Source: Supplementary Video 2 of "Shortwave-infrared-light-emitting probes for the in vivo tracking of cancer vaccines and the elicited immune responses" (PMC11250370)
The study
The authors make a cancer vaccine from infrared-luminescent, polymer-coated erbium nanoparticles (pErNP) carrying the antigen ovalbumin and the adjuvant CpG B. They inject it under the skin at the tail base of C57BL/6 mice, many bearing E.G7 (ovalbumin-expressing) tumours, and image the vaccine and immune cells in living mice.

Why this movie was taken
To follow the vaccine at higher resolution than whole-body imaging, using near-infrared light-sheet microscopy in a living mouse, in lymphatic vessels associated with the inguinal lymph node. Single panel, one channel: the black-blue-white scale is presumably pErNP luminescence intensity (detected at 1,500-1,700 nm in related images), so it marks particles, not cells or vessel walls. No label outlines the vessel or node. Printed clock 22.2 to 2307.4 s, about 5.5 s between distinct frames; many file frames are duplicates. Clock zero relative to injection is not stated. Scale bar 50 µm.

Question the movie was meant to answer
Does the distribution or brightness of the vaccine signal in this region change over time, and if so how and where?

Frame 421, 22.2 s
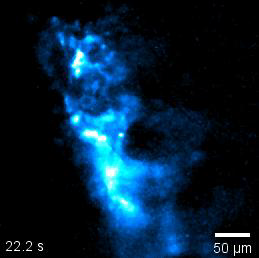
Lymphatic vessels at the inguinal node drain the skin of the tail base, so vaccine injected there should reach this region in lymph. Initial lymphatics take up fluid and particles through flap-like endothelial junctions; collecting vessels then drive lymph onward by muscle contraction, with valves preventing backflow. In the node, sinus macrophages and dendritic cells can capture particles, and dendritic cells can present the ovalbumin to T cells while CpG activates them through TLR9. The movie asks whether vaccine here passes through, builds up or stays put. Only pErNP luminescence is seen, so vessel walls and cells must be inferred.

Vaccine has already arrived by this early frame, and unevenly. Most of it lies in a continuous tract roughly 30-80 µm wide, plausibly a lymphatic lumen or its particle-laden wall. Within the tract, intense foci about 10-20 µm across could be aggregates or particles concentrated in phagocytes; one frame cannot separate these. At one end the signal breaks into a mesh around dim, rounded spaces some 15-30 µm wide, and a larger void flanks the tract. Particles seem excluded there, perhaps by adipocytes of the inguinal fat pad. Fainter signal beside the tract may be leaked or out-of-focus vaccine. Flow direction cannot yet be read.

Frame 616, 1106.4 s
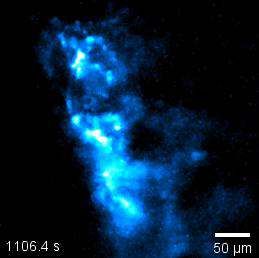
Most of the vaccine is held in place over these 18 minutes: the tract, the mesh's dominant deposit and the small dim ring below it all persist. Free particles in moving lymph would normally clear such a short stretch in seconds to minutes, so this pool is probably bound to the wall, captured by cells or trapped in stagnant lymph.

One small focus does travel. About 5 µm across and clear from about 390 s on the mesh rim opposite the dominant deposit, it sits still until about 780 s, moves about 9 µm at just under 2 µm/min, and joins the mesh's lower-edge focus by about 1085 s while its neighbours shift by about 1 µm or less. Particles carried by a slowly crawling phagocyte would fit (dendritic cells average 4-5 µm/min in skin, PMC8161367); an oblique fibre drifting through the light sheet could look similar.

Roughly once a minute, the tract also brightens for about 10 s while the mesh dims, probably brief tissue movement through the light sheet. Slower changes run beneath: the patch beyond the large void intensifies from about 500 s, the side branch dims from about 650 s, and a focus bordering the void fades. No bulk flow direction emerges.

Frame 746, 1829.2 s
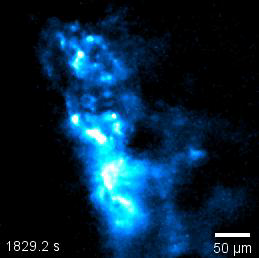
The vaccine pool is still retained, and brief pulses ride on a modest slow rise in the tract. The mid-tract's large size at 1356.6 s, and again at 1829.2 s when it reaches roughly 30 by 40 µm, catches two of about fourteen pulses in this interval, each gone within about 10 s. Vaccine is therefore not building and clearing over minutes here. The mesh and side branch dim as the tract brightens, and mesh foci jog by under 1 µm, so tissue moving briefly through the light sheet is likelier than fresh lymph. Between pulses, the lower tract brightens by about 15% from about 1200 s.

Smaller changes last longer. A focus about 10 µm across gathers between mesh and tract by about 1375 s, then shifts about 6 µm toward the void side between about 1510 and 1830 s, roughly 1 µm/min, while nearby mesh foci hold their places. On the tract's void-facing edge, a focus enlarges and a second becomes distinct about 15 µm away. The patch beyond the large void keeps brightening. Slowly crawling or spreading phagocytes holding particles would fit these cell-sized changes, though clumps or depth drift remain possible.

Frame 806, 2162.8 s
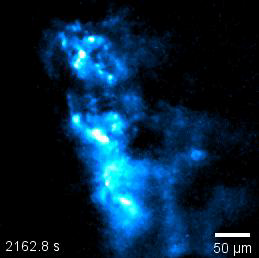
Vaccine in the mesh rearranges along an existing line while the main pool stays retained. The lower-edge deposit begins as two lobes about 9 µm apart. From about 2000 s, the lobe nearer the inner mesh stretches along a faint oblique line, and by about 2140 s its brightest part lies about 10 µm away beside an inner mesh spot, leaving a beaded strand. The other lobe and the inner spot move by about 1 µm or less, and mesh foci overall shift by less than 1 µm, so drift of the whole field does not explain this. A particle-bearing phagocyte extending along a septum would fit; an oblique septum tilting through the light sheet could also appear to slide.

The mid-tract's large size at 1940 s is another brief pulse, so its drop by 1996 s does not mark clearance. Between pulses the deposit stays broad and gradually separates into two spots.

Other sites thin out slowly. The spot between mesh and tract fades, the small ring loses its outline, and the void-facing edge focus broadens before dimming. The patch beyond the large void remains.

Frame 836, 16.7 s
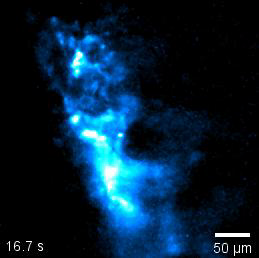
Vaccine stays retained to the end of the recording. From 2162.8 to 2301.8 s the mesh foci, the large void and the patch beyond it keep their positions, while the mid-tract pulses three times, near 2185, 2241 and 2302 s. Each pulse fades within about 10 s, and the mesh and side branch dim as the tract and its outer edge brighten. Opposite changes across the field do not fit uniform illumination or added vaccine; brief tilting of the tissue through the light sheet fits better. Deep breaths, faster breathing caught intermittently by one image every 5.6 s, or vessel contractions could drive that movement.

The jump to 16.7 s is the movie restarting, so its changes are not a new vaccine response. It does allow a start-to-end comparison: over about 38 minutes the tract persists, the mesh gains foci and separates from the tract by a dimmer gap, the void-side focus disappears, and the patch beyond the void brightens. Summed signal ends roughly a tenth higher. Vaccine thus appears locally rearranged, without net clearance or transport along the tract.

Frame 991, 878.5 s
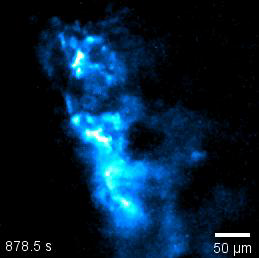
The recording is replaying its first 14 minutes, so this adds detail on timing rather than a new vaccine response: retained vaccine is rearranged at separate sites, at different times. The compact void-side focus is bright through about 200 s, weakens gradually, and slides about 5 µm along the void margin by 620 s. A faint strand forms along the same margin below it and is its only lasting trace by the end. Two mesh foci are already distinct by 433.7 s. The tract's central focus narrows between about 450 and 660 s and shifts about 4 µm toward the tract's outer margin; its larger appearance at 433.7 s is partly a brief pulse. The patch beyond the void brightens from about 500 s, and one mesh focus starts moving from its rim position toward the lower edge at about 780 s.

This staggered order argues against a single tissue jump, although slow drift in depth could reveal different structures in turn. Phagocytes carrying or redistributing particles could explain the small foci, as could clumps loosening or forming. The upper tract also resolves into separate foci with dimmer pockets between them, but no common direction suggests lymph transport.

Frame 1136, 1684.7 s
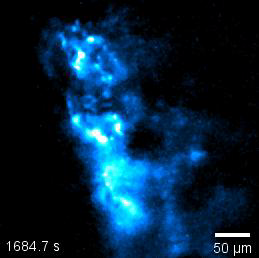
Vaccine is concentrating into small foci while the diffuse signal between mesh and tract thins. The mesh's lower edge gains partly by merger: a spot about 5 µm across moves toward it from the mesh rim, is still separate at about 1055 s, and has joined it by about 1085 s. The deposit brightens at that step, condenses, then broadens sideways. On the tract's edge facing the void, a focus sharpens by about 1030 s and intensifies to about 10 by 15 µm by 1684.7 s. A spot between mesh and tract emerges faintly at about 1270 s and is distinct from about 1375 s.

The edge focus stays put, as a resident macrophage or particles clumped on matrix would. The spot in the gap moves slowly toward the void side, about 4 µm between 1467 and 1690 s, slower than the several micrometres per minute typical of migrating dendritic cells. The merger suggests that some local gain comes from particles being brought together, perhaps by a phagocyte. Thinning haze could likewise mean capture of dispersed particles, but a slow depth shift that sharpens these structures would look similar. Brief pulses of the tract continue about once a minute and leave the foci in place.

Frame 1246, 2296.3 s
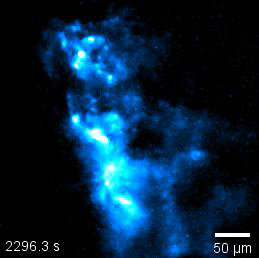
The vaccine foci that had concentrated by 1684.7 s prove temporary, while the larger pool stays retained. The spot between mesh and tract is already weakening by 1795.9 s, drifts a few micrometres further toward the void side, is faint by 1990.5 s and has nearly merged into the background by 2101.7 s. The void-facing edge focus broadens, then dims and becomes diffuse by 2185.1 s, while the compact focus on the tract's opposite edge keeps its place. At the mesh's lower edge, one of two lobes shifts about 10 µm along an oblique line between about 2000 and 2140 s, forming the strand that remains through 2296.3 s. A tiny focus also separates from the tract at the void margin from about 1870 s and stays there.

Erbium luminescence is generally photostable, so bleaching is an unlikely cause. Phagocytes may have moved, changed shape or left the light sheet, or loose clumps dispersed; slow tilting of the tissue could contribute, although mesh foci shift by under 1 µm overall. The mid-tract's flare at 2185.1 s is one of the brief, recurring pulses and is gone in about 10 s. None of this shows net clearance or transport along the tract.

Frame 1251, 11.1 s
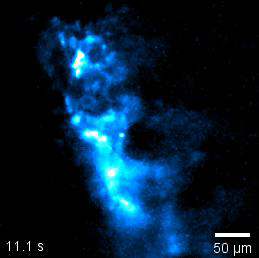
Retained vaccine stays at nearly fixed sites over about 38 minutes. The clock's return to 11.1 s is another replay, so the real sequence runs from this frame to the previous one. The compact focus at the tract's outer edge lies within about 2 µm of the same place at both times, the lower focus within about 3 µm, and the peaks of the upper and mid-tract deposits within about 8 µm. That stability fits wall-bound particles or resident phagocytes better than particles carried in flowing lymph.

Vaccine around these sites does change. The mid-tract focus goes from compact to elongated, with two peaks and broader surrounding signal, while the tiny void-side focus is lost and the patch beyond the void brightens. The mesh's dominant deposit, about 30 µm long at the start, ends shorter and as separate foci. Loosening clumps or phagocytes changing shape could do this, though a slight depth shift remains possible. Two endpoints cannot show whether particles moved between sites.

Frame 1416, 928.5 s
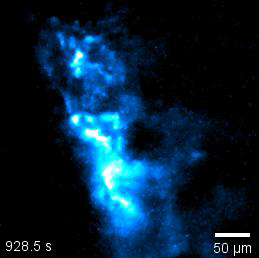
Vaccine in the tract slowly draws into a narrow line while pulsing briefly in place. This is another replay. Between about 450 and 760 s, the round mid-tract focus narrows, shifts about 5 µm toward the tract's outer margin and gains a limb toward the lower focus. The strong crescents at 789.5 and 928.5 s, the latter over 40 µm long, catch pulses: at each, the tract brightens for about 10 s and then returns to the narrower shape, while the mesh's dominant deposit dims. About a dozen and a half such pulses occur in these 15 minutes, so the crescent itself is not lasting spread.

Together the mid-tract and lower foci trace a curved path, as particles coating a vessel wall or sinus margin might. Brief tissue tilt through the light sheet would explain the pulses, and slow depth drift or local particle movement the gradual narrowing. No advancing front shows directed transport along the tract.

At the void margin, the compact focus fades into a short strand that forms gradually from about 450 s. In the mesh, a spot about 5 µm across leaves its resting place on the rim near 780 s and has moved about 7 µm toward the lower edge by 928.5 s.

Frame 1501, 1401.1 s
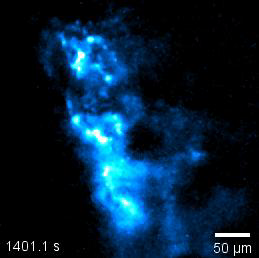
Vaccine comes together at the mesh's lower edge, while the main tract keeps its form between brief pulses. A spot about 5 µm across closes the last few micrometres to the lower-edge focus, stands just apart from it at about 1055 s, and joins it by about 1085 s. The combined deposit is first upright, then condenses into a roughly 10 µm spot by 1401.1 s, brighter than before the merger. Neighbouring mesh foci shift by about 1 µm or less meanwhile, so local movement, perhaps of a phagocyte carrying particles into another deposit, fits better than drift of the whole field. A fibre crossing the light sheet obliquely remains an alternative.

The mid-tract crescent at 928.5 s is the peak of a pulse lasting about 10 s. Eight or nine more pulses follow, and the small focus seen at 1011.9 and 1234.3 s is simply the state between them. A ring about 20 µm across between mesh and tract persists through these minutes; its blur in the brightest images is brief. The ring could be vaccine around a cell or small vessel. The void-facing edge focus strengthens. No focus travels along the tract, so directed lymph transport is still not evident.

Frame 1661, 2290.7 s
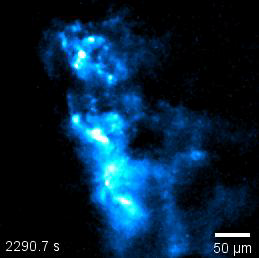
Vaccine leaves the gap between mesh and tract gradually, while the main deposits beside it stay put. The spot in the gap is strong at 1540.1 s, weaker by 1706.9 s, and by 1845.9 s lies about 6 µm nearer the void side, a steady slide of roughly 1 µm/min before it fades. The 20 µm ring there loses its tract-outer side from about 1870 s and is reduced to a short beaded strand. If vaccine outlines a cell or small vessel, the strand could be one remaining side of it.

The mesh's lower-edge focus has two lobes by about 1670 s. From about 2000 s the inner lobe stretches along an oblique line, and by about 2140 s its brightest part lies about 10 µm from where it began, a few micrometres per minute, while the other lobe stays in place. That pace is within the range of crawling leukocytes, so a particle-bearing phagocyte extending along a septum is plausible. By 2151.7 s the void-facing focus is diffuse too. Foci at the mesh's top and the tract's outer edge hold their positions, so neither sideways drift nor lymph flow explains the pattern well; slow depth drift could still contribute.

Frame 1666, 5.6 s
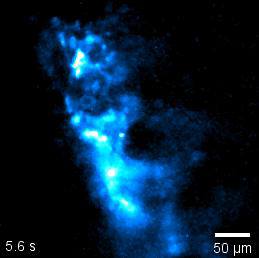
Vaccine keeps occupying the same tissue framework while its distribution along that framework changes. The return to 5.6 s is another replay, so real time runs from this frame to the previous one. At 5.6 s a faint strand already follows the line between rounded mesh spaces where the oblique, beaded strand lies at 2290.7 s. A standing septum or matrix fibre therefore probably sets the line, and the part of the lower-edge deposit that shifted about 10 µm along it may be particles, or a phagocyte holding them, using it as a track.

The gap's ring is complete at the start, and the late beaded strand lies on its void-facing side, supporting the idea that one side remains. Over the same interval the mesh's large deposit breaks up, its top focus brightens, and two neighbouring upper-tract foci become one broad deposit. Faint signal beyond the void nearly doubles, while the void itself stays dark and the gap dims, so a uniform change of illumination does not explain it; slow local spread of vaccine or a depth change could. Endpoints alone cannot establish transport between sites.

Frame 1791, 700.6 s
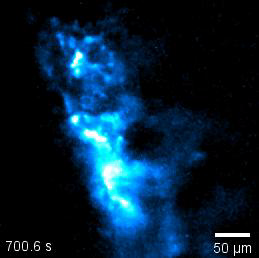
Vaccine at the void margin redistributes slowly, whereas the mid-tract only pulses, so the two sites probably do not share one cause. This is the replay's early phase. The void-side focus is bright to about 200 s, then weakens steadily, and slides about 5 µm along the margin by about 620 s. A strand appears beneath it from about 450 s and is roughly 15 µm long by 611 s. That continuity makes the strand likelier to be partly the same particles, from a loosening clump or a phagocyte elongating, though a deeper layer is not excluded.

The mid-tract crescent at 700.6 s, just over 40 µm long, is the peak of a brief pulse, and the longer shape at 589.4 s is the tail of another. At 478.2 s the deposit is seen between pulses. The merged upper-tract bar and brighter outer edge at 700.6 s belong to the same pulse. Between pulses the mid-tract deposit narrows and shifts about 4 µm toward the outer margin. Pulses lasting about 10 s could come from breathing or other body movement tilting the tissue through the light sheet, or from lymphatic contractions; opposite dimming in the mesh favours movement. In the mesh, a rim focus forms by about 390 s and stays still.

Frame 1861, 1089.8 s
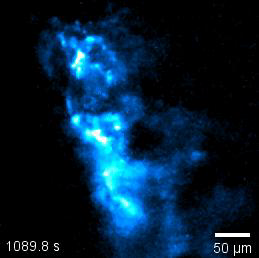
A travelling vaccine focus reaches a standing one in the mesh. The small rim focus rests until about 780 s, then moves at just under 2 µm/min toward the mesh's lower edge. It is still separate at about 1055 s and joins the deposit there by about 1085 s, which makes the lower-edge focus upright and brighter by 1089.8 s. Foci within about 20 µm shift by about 1 µm or less. This speed is below the 4-5 µm/min average of dendritic cells in skin (PMC8161367), but a slow phagocyte carrying particles would fit; an oblique fibre drifting through the light sheet is the main alternative. On the tract's void-facing edge, a separate broad deposit extends downward from about 830 s and narrows to a bright spot about 10 µm across by 1034.2 s. No trail links it to the mesh.

The mid-tract crescent at 839.6 s is a pulse that has gone well before 895.2 s. Seven such pulses occur here, each lasting about 10 s and usually about 56 s apart, with the mesh and side branch dimming as the tract brightens. Brief tissue movement is the likeliest cause. The ring in the gap is traceable throughout and shows no lasting change.

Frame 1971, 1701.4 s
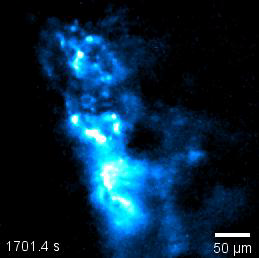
Vaccine signal rises modestly along much of the tract in this replayed stretch, without foci moving along it. Between brief pulses, the lower focus and its haze brighten by about 10-15% from about 1200 s, and the mid-tract deposit becomes longer by about 1590 s. The much stronger mid-tract at 1506.8 and 1701.4 s adds pulses lasting about 10 s, so those two images exaggerate the rise. More particle-laden lymph in the lumen could cause the slow part; a gradual depth shift could too. At the pulse peak the mesh dims and the outer edge brightens, which fits brief tissue tilt rather than uniform illumination.

Other local changes overlap. The patch beyond the void grows brighter from about 1250 s, and the side branch, dim until about 1400 s, partly recovers. The mesh's lower-edge focus turns from upright to sideways with two lobes. The spot in the gap forms and slides toward the void side at roughly 1 µm/min. The void-facing edge ends with two spots about 15 µm apart. Phagocytes moving or changing shape, or particle clusters separating, could explain these. The ring stays nearly complete and becomes clearer.

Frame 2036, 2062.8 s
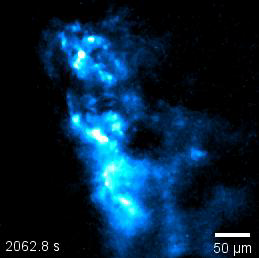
Vaccine spreads out or leaves the imaged plane at several small sites in sequence, while the main pool stays retained. In the gap, the compact spot keeps sliding toward the void side, flattens by 1868.2 s and then fades, and the ring loses its outline from about 1870 s. At the void margin, a tiny focus about 5 µm across separates from the tract at about 1870 s, shifts 2-3 µm and then stays. The void-facing edge focus broadens by 2062.8 s. The lower-edge deposit keeps its two lobes until about 2000 s; between then and 2062.8 s the inner lobe extends along the oblique line, forming a strand.

Tissue creep is too small to explain these changes: mesh foci shift by a median of well under 1 µm over this interval. Local dispersal of particles or phagocytes changing shape and position fits better, although a change in depth without sideways movement remains possible. The broad mid-tract patch and bright outer edge at 1757.0 s are one brief pulse, so their weaker state afterwards is not a decline; between pulses the tract is at its brightest of the interval near 1940-1990 s. No deposit advances along the tract, so lymph transport remains unsupported.

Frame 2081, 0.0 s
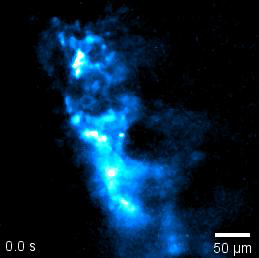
Vaccine in this region settles into a nearly fixed pattern late in the recording, apart from one last local rearrangement and repeated brief pulses. Until about 2140 s, vaccine continues to shift along the mesh's oblique line, and the inner lobe's brightest part comes to rest beside the inner mesh spot; after that the strand barely changes. The mid-tract swells into a crescent about 45 µm long at 2090.6, 2185.1 and 2240.7 s, each time for about 10 s, and the mesh dims as it does so. The two-spot shape at 2146.2 and 2257.4 s is the state between pulses. Such full returns fit particle-bearing tissue moving briefly through the light sheet, or perhaps passing lymph pulses, better than lasting delivery or clearance.

The patch beyond the void stays put. The void-facing edge focus becomes diffuse.

The return to 0.0 s is another replay. Compared with that true start, 2257.4 s shows a broader haze around the lower tract and more faint signal beyond the void, possibly dispersed vaccine or a different depth, but no directed transport along the tract.

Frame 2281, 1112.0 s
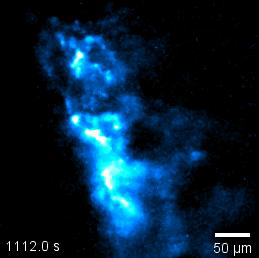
Vaccine in the mid-tract changes position slightly, while elsewhere one small focus travels. This is the early phase replayed. Between pulses the compact mid-tract deposit narrows by 556.0 s and its peak shifts about 4-5 µm toward the tract's outer margin, although the lower focus holds its place. The strong crescent at 1112.0 s is a pulse that was absent 6 s earlier and fades within seconds; it follows the new line, as a particle-coated wall brought briefly into the light sheet would. Some twenty such pulses occur in this stretch. Breathing-driven or other brief tissue movement is likelier than repeated delivery, because the mesh dims each time.

In the mesh, the small rim focus stays still from about 390 to 780 s, then moves about 9 µm and merges with the lower-edge focus by about 1085 s, perhaps inside a slowly crawling phagocyte.

Slower changes run elsewhere: the side branch's deposit starts dimming between 556.0 and 750.6 s as the patch beyond the void sharpens. They lie about 100 µm apart with no vaccine seen travelling between them, so gradual tissue tilt is likelier than transfer.

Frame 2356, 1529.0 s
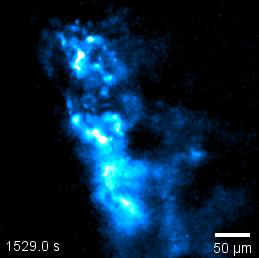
Vaccine in the mid-tract brightens along the same line about once a minute, while slower, longer-lasting changes proceed nearby. The crescents at 1167.6 and 1445.6 s, each about 40 µm long, are the peaks of pulses lasting about 10 s; six more fall between them, and the short spot at 1334.4 and 1529.0 s is the state between pulses. The return to one line suggests particles fixed on a wall or sinus margin, alternately in and out of view, rather than fresh vaccine each time. The mesh's large deposit is weaker at each pulse and the mesh foci jog by under 1 µm, which favours brief tissue movement over lymph pulses. Most pulses are spaced about 56 s apart, but with one image every 5.6 s a faster rhythm such as breathing could appear slowed.

Separately, the mesh's lower-edge deposit, enlarged by the recent merger, condenses and then flattens sideways, and the gap spot becomes distinct by about 1375 s; both outlast the pulses. The upper-tract bar separates into two foci. Phagocytes or clumps gathering particles locally remain possible; slow depth drift does too.

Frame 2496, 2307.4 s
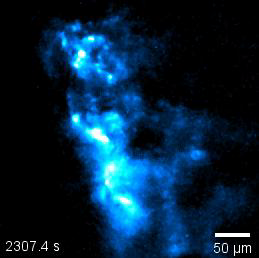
Vaccine ends the recording rearranged along existing tissue lines, with the large pool still retained. The lower-edge focus is two-lobed by about 1668 s. From about 2000 s its inner lobe extends along the mesh's oblique line and by about 2140 s lies about 10 µm away, beside an inner mesh spot that was already present at 1529.0 s; the strand stays beaded to the end. The other lobe and the inner spot move by about 1 µm or less. A standing septum or matrix fibre probably sets the line, and particles, or a phagocyte holding them, may have moved along it.

The gap empties in overlapping steps: the spot slides toward the void side, weakens from about 1780 s and is nearly gone by 2057.2 s, while the ring opens and is reduced to a beaded remnant. The void-facing edge focus splits, then blurs, and a tiny focus separates at the void margin from about 1870 s. The mesh's top and the tract's outer-edge foci stay fixed. Local dispersal or cell movement is plausible, with slow depth drift as a contributor. No vaccine is seen crossing the gap. Signal summed over the field ends a few percent higher than at 1529.0 s, so nothing shows net clearance.

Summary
Lymphatic vessels draining the tail base should carry injected vaccine toward the inguinal node, where phagocytes can capture it and dendritic cells can present its ovalbumin. The movie shows only particle luminescence; vessels and cells are inferred. It repeats one recording of 0.0-2307.4 s.

Vaccine is already present at the start, in a tract 30-80 µm wide and a mesh around dim spaces that may be adipocytes. This pool stays for about 38 minutes, so much of it is probably wall-bound, captured or in stagnant lymph.

Two kinds of change run on top. About once a minute, the tract brightens for about 10 s while the mesh and side branch dim, most likely brief tissue movement through the light sheet. More slowly, vaccine shifts locally. The void-side focus fades into a strand, mostly between about 200 and 620 s. The patch beyond the void brightens, mainly from about 500 to 1650 s. A small mesh focus moves about 9 µm between about 780 and 1085 s and merges with the lower-edge focus. A gap spot forms by about 1375 s, slides about 6 µm and fades after about 1780 s. Part of the lower-edge deposit shifts about 10 µm along an oblique line between about 2000 and 2140 s. No deposit travels along the tract.

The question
Yes, distribution and brightness both change, but locally, and the movie answers the question only partly. Comparing 22.2 with 2307.4 s shows the void-side focus lost, the patch beyond the void brighter, the mesh's large deposit broken up and the mid-tract focus reshaped. Signal summed over the field, ignoring the pulses, holds nearly level to about 1150 s, rises by roughly 15% by about 1990 s and ends about 12% above the start, on the displayed scale. Faint signal beyond the void nearly doubles while the gap dims. This is a modest gain in view, with no net clearance and no direction of flow. One thin plane, without vessel or cell labels, cannot separate added vaccine from slight depth drift.

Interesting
1. The tract pulses 41 times, most often 56 s apart, always with the mesh dimming and with mesh foci jogging by under 1 µm. I am confident of the pulses and fairly confident that tissue moves. Deep breaths, ordinary breathing caught intermittently by one image every 5.6 s, vessel contractions or an instrument cycle could drive them. Faster imaging with respiration recording and a lymphatic endothelial label would separate these.

2. One focus about 5 µm across crosses the mesh at just under 2 µm/min and joins another, while its neighbours stay within about 1 µm. A slow phagocyte carrying vaccine would fit; dendritic cells in skin average 4-5 µm/min (PMC8161367). Confidence is high for the displacement, low for the cell, because an oblique fibre drifting through the plane could mimic it. CD169 or CD11c labelling in z-stacks could test it.

3. The mesh's oblique strand forms when part of one deposit shifts along a line faintly marked at the start, suggesting a septum or matrix fibre used as a track. Confidence is moderate for the line, low for the mechanism. Collagen second-harmonic imaging with a phagocyte label, and antigen-free particles for comparison, would test this.

